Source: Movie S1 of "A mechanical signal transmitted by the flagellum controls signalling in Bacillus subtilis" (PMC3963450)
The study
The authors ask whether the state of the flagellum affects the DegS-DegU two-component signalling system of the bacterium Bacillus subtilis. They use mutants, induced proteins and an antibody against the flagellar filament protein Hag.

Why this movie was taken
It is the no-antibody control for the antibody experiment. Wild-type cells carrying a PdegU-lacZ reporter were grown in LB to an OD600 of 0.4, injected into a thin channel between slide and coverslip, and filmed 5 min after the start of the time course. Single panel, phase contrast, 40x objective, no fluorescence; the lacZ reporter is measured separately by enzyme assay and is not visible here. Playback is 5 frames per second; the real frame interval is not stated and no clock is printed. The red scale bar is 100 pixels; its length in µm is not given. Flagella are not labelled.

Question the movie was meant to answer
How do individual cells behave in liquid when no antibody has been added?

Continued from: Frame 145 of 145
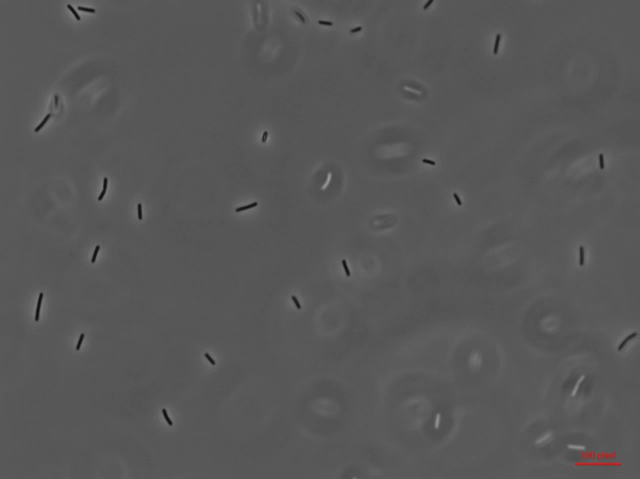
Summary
Wild-type *B. subtilis* cells swim by rotating helical Hag filaments, powered by ion-driven motors; this is known from other work, since flagella are unseen here. Times are frame numbers because the real interval is not stated. Dispersed rods at frame 1 proved to be swimming by frame 19, when neighbours moved along their own axes in different directions. In-focus cells covered about a third of a body length per frame, in smooth runs that dominated to frame 145, with few convincing tumbles (candidates around frames 29 and 125). Many in-focus cells curved clockwise, probably from counter-rotation of body and bundle near the glass. Cells also swam through the depth of the liquid, changing between sharp, pale and end-on views. Bent cells flipped between mirrored shapes (around frame 131), as bodies rolling against bundle torque would. Encounters dispersed: the trio overlapping at frame 85 had separated by frame 89. Two pairings lasted longest, each about 20 frames: one from about frame 53 to 73, the other from about frame 80 to 100. Both joined cells that had arrived separately, and both came apart. No lasting clump formed.

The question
Without antibody, individual cells swim freely and independently, mostly in smooth runs, and part after meeting. The movie answers this clearly in qualitative terms. Frames 19 to 37 show self-propelled runs in differing directions, frames 85 to 89 show a three-cell overlap dispersing, and frames 142 to 145 show swimming continuing to the end. The answer is only partial for numbers: without a frame interval or a scale in micrometres, speeds and tumble rates cannot be given in real units, and cells leave focus. This movie alone cannot show what antibody does, whether flagella rotate normally, or how DegS-DegU responds. The paper's anti-Hag movie (S2) supplies the contrast: there cells sit in small tangles and traced cells hardly move, about a sixtieth of the distance per frame seen here if both were filmed at the same rate. File order and that companion's content identify this movie as S1.

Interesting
1. Sharp cells mostly curve clockwise, whatever their heading: of 92 traced, 54 clockwise, 14 counterclockwise, the rest nearly straight. The pre-immune serum control (S4) shows the opposite bias, 87 counterclockwise to 20 clockwise, so the sense is not fixed by the cells alone. Swimming beside opposite glass walls would explain both, as counter-rotation of body and bundle bends paths near a wall (PMC4438609, *E. coli*). I am confident of the bias, less of its cause, because the focal height is not stated. Tracking one sample at both walls and mid-channel should show opposite bias at the walls and none between.

2. Some short rods swing widely, even end-on, while drifting steadily at about half to two thirds of the usual speed (frames 75 to 89). A poorly aligned bundle could cause this wobble, and simulations of *B. subtilis*-like cells give large wobble angles when filaments do not gather into one or two bundles (PMC7940165); repeated brief unbundling could mimic it. Confidence is moderate. Fluorescently labelled filaments filmed at high speed, with cell length measured, would separate these.

3. Two pairs of independent swimmers shared a course for about 20 frames. In one, a short cell swung from side to side at a longer one's leading end before slipping back (frames 53 to 73). In the other, two rods drew alongside, changed depth together and swam in tandem before diverging (frames 80 to 113). Hydrodynamic or loose flagellar coupling might briefly hold swimmers together. Confidence is low, from two pairs. Comparing pairing times with chance encounters in simulated tracks, and imaging labelled flagella in pairs, would test it.

